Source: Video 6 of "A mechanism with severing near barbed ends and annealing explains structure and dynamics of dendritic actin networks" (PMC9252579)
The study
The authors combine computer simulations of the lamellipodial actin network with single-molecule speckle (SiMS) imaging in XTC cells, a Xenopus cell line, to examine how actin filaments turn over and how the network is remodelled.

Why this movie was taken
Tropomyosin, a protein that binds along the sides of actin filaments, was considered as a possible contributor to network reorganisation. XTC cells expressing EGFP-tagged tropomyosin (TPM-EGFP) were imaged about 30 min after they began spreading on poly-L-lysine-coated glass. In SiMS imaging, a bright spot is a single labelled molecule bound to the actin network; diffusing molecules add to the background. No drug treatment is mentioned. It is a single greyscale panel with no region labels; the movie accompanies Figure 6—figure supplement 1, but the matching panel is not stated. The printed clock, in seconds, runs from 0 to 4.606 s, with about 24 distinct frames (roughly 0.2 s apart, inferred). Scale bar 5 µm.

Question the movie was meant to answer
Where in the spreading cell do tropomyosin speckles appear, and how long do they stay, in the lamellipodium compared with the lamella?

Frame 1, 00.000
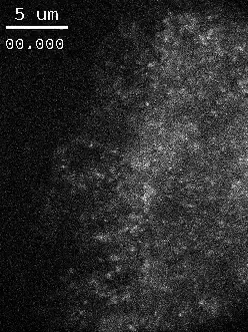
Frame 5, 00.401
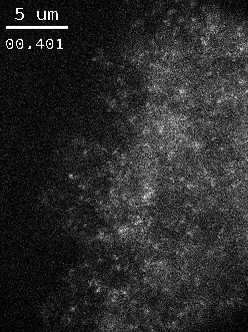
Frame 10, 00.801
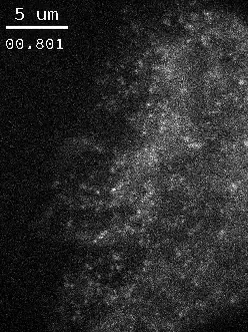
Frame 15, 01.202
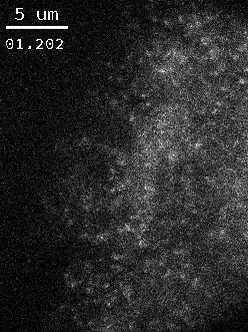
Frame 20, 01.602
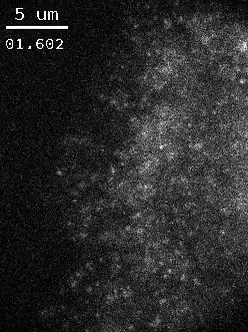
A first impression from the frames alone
Tropomyosin sites stay occupied longer inside, and occupancy decay looks two-phase in both zones. From the notes' measurements, about 65% of bright interior spots and 38% of outer spots still mark an occupied site after 1 s, and about 50% and 20% after 4 s. One exponential set by the 1 s values would leave about 18% and 2% at 4 s, so both zones seem to mix brief landings with long-held sites. The zones may differ in how many long-held sites they contain as well as in how fast dimers leave. Tropomyosin is known to bind weakly alone and better in end-to-end chains; a sparse set of chain-bearing filaments or bundles in an outer network of brief binders is an inference. Successive dimers at one site could also produce the long phase.

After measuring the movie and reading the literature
Tropomyosin stays longer inside; decay not single-rate
In the one spreading frog cell filmed, tropomyosin stays on the actin network longer in the interior than near the edge, and in both zones many molecules leave within about a second while a remainder stays for several seconds.

Tropomyosin binds along actin filaments. The reader proposed that it stays longer in the interior of this spreading cell, and that brief and held binding mix in both zones. Everything below rests on one movie of one cell, plus the paper's plotted tracks, probably from that same cell.

What cannot be tested here comes first. Chains, bundles, filament age and repeated use of one site all remain open, because there is no mutant, sparse label or second cell.

The zone difference is real and already published. Fixed-site occupancy after 1 s was 63% inside and 41% outside, near the reader's figures. The paper reports decay times of 16.1 s and 2.98 s.

The two-phase claim needed correction in two directions. Chance overlap gives 14-19% occupancy, while interior speckles drift inward at about 40 nm/s, so fixed windows lose bound molecules. Following the flow without a threshold, interior correlation at 3.6 s is 0.50 where one exponential predicts 0.28; outer is 0.27 against 0.04. The outer half nearest the edge, taken alone, is not separated from one exponential by this measure.

Synthetic speckles with known lifetimes were tracked the same way. Mixtures beat every single lifetime tried in three of three bands, strongly in the interior and weakly in the far outer band. Spots were restarted, so molecules are counted repeatedly and these margins are overstated. Survival also falls toward the edge within the outer zone, from 52% to 25% at 1 s, so part of the outer tail is spatial. In the lower interior the excess nearly vanishes, and bright spots outlast dim ones, as overlapping molecules would.

Read from the paper's plot, 56 lamellipodial and 70 lamellar speckles each reject one exponential (p=0.007); the lamella result weakens once early points are dropped. Shared rates with a different mix fit better than different rates with a shared mix (AIC 691.5 against 697.6), but a stretched exponential does as well (691.7). A continuous spread of binding times is therefore as good as two kinds. The movie and plot also give different time constants. Actin survival curves made the same way show a similar initial shortfall and sometimes a late plateau (Fig 6C), so the shape may be partly methodological.

Seen, then: longer stay inside, and a decay that one rate does not describe well. Inferred: held molecules are a minority in the lamellipodium. Fast and slow tropomyosin exchange was known from photobleaching of stress fibres (PMC5158027). What is left as new is a modest extension to single speckles in a lamella and a lamellipodium.

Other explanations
1. Pooling across space. FOR: survival falls toward the edge (52% at 1 s within 2 um, 25% beyond 3 um). AGAINST: the far band alone leans to a mixture, but weakly. Large part of the outer tail: 50%.
2. A continuous spread of binding times instead of two kinds. FOR: stretched exponential AIC equals the two-rate fit. No test here separates them. 50%.
3. Blinking, near-threshold flicker or transient clumps of unbound molecules as the fast phase. FOR: interior fast phase is 1-2 frames; lamella significance weakens when early points go. AGAINST: one-frame gaps bridged; injected speckles of matched brightness (median z 6.3-6.5 against 6.2) lost 3% at the first step for 3-6 s lifetimes against 11% seen; but injected speckles did not blink and were not diffusing, so this is not excluded. First-frame drop plus one exponential is disfavoured on the plot (AIC 702.3 against 691.5). Part of the interior fast phase: 45%.
4. Overlapping or successive dimers as the tail. FOR: bright spots last longer; random starts still show 5-10% survival at 2.8 s. AGAINST: chance handoff is included in the injections; dim interior spots alone still exceed prediction (40% against 25% at 3 s). 20% as main cause.
5. Counting method or actin turnover. FOR: actin curves by the same counting have similar shape, and some actin at the edge leaves within 3 s (Fig 6A, 6C). AGAINST: actin decay in lamellipodia averages 63 s, far slower than tropomyosin; my threshold-free measure also shows the tail. 20% as main cause.
6. Static texture or folds: ridges excluded with little change; 5%. Photobleaching: 0.016 /s per the paper; below 5%.
7. One exponential per zone with different rates (the paper's fit): gives the zone difference but is disfavoured; 15%.

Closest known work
NEAREST: PMC5158027 (opened, passages). FRAP of Tpm3.1 on fibroblast stress fibres needs a double exponential (p<0.0001), read as fast exchange on exposed filaments and slow exchange (half-time 40-65 s) inside bundles. Same: fast and slow tropomyosin exchange in cells. Differs: bulk recovery, bundles, no lamellipodium. Left as new: departure from one rate seen in tropomyosin speckles, in a lamella and a lamellipodium, in one cell.
PMC9252579 (source, opened, passages): same data and zones; faster loss in lamellipodia, one exponential each.
PMC5404920 (opened, passages): yeast Cdc8 binds poorly alone and loads cooperatively; residence on coated filaments fitted with one exponential, in vitro.
PMC7688639 (opened, passages): two-timescale dwell times for utrophin actin-binding domains, so such curves are common for actin binders.
PMC11748362 (opened, passages): Tpm4.2 excluded from lamellipodia; no lifetimes in passages read.
PMC11506546, PMC6287813 (opened, passages): tropomyosin on single filaments in vitro; no cell zones.
PMC9592052 (opened, passages): probes; no lamellipodial residence time found.
PMC5539652 (opened): speckle-method review; no match for tropomyosin.
Higashida 2008, cited by the source for the imaging, was not found.

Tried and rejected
Fixed-site occupancy as the final measure: mixes chance overlap (14-19%) with loss by flow. Ridges as source of the outer tail: excluding them changed little. Pixel-noise detections as the fast phase: about 1% of spots. Tracker-made tails: random starts and injected single lifetimes checked; a short single lifetime can itself leave a small tail (tau 1 s interior: 18% at 3 s, 12% predicted). My earlier statement that the outer <3 um band does not decide between models is replaced: with more mixtures tried, a mixture is better. My earlier claim that separate rates add nothing is weakened by the equal stretched-exponential fit. Exact time constants are not claimed. Video 4 set aside as simulated actin.

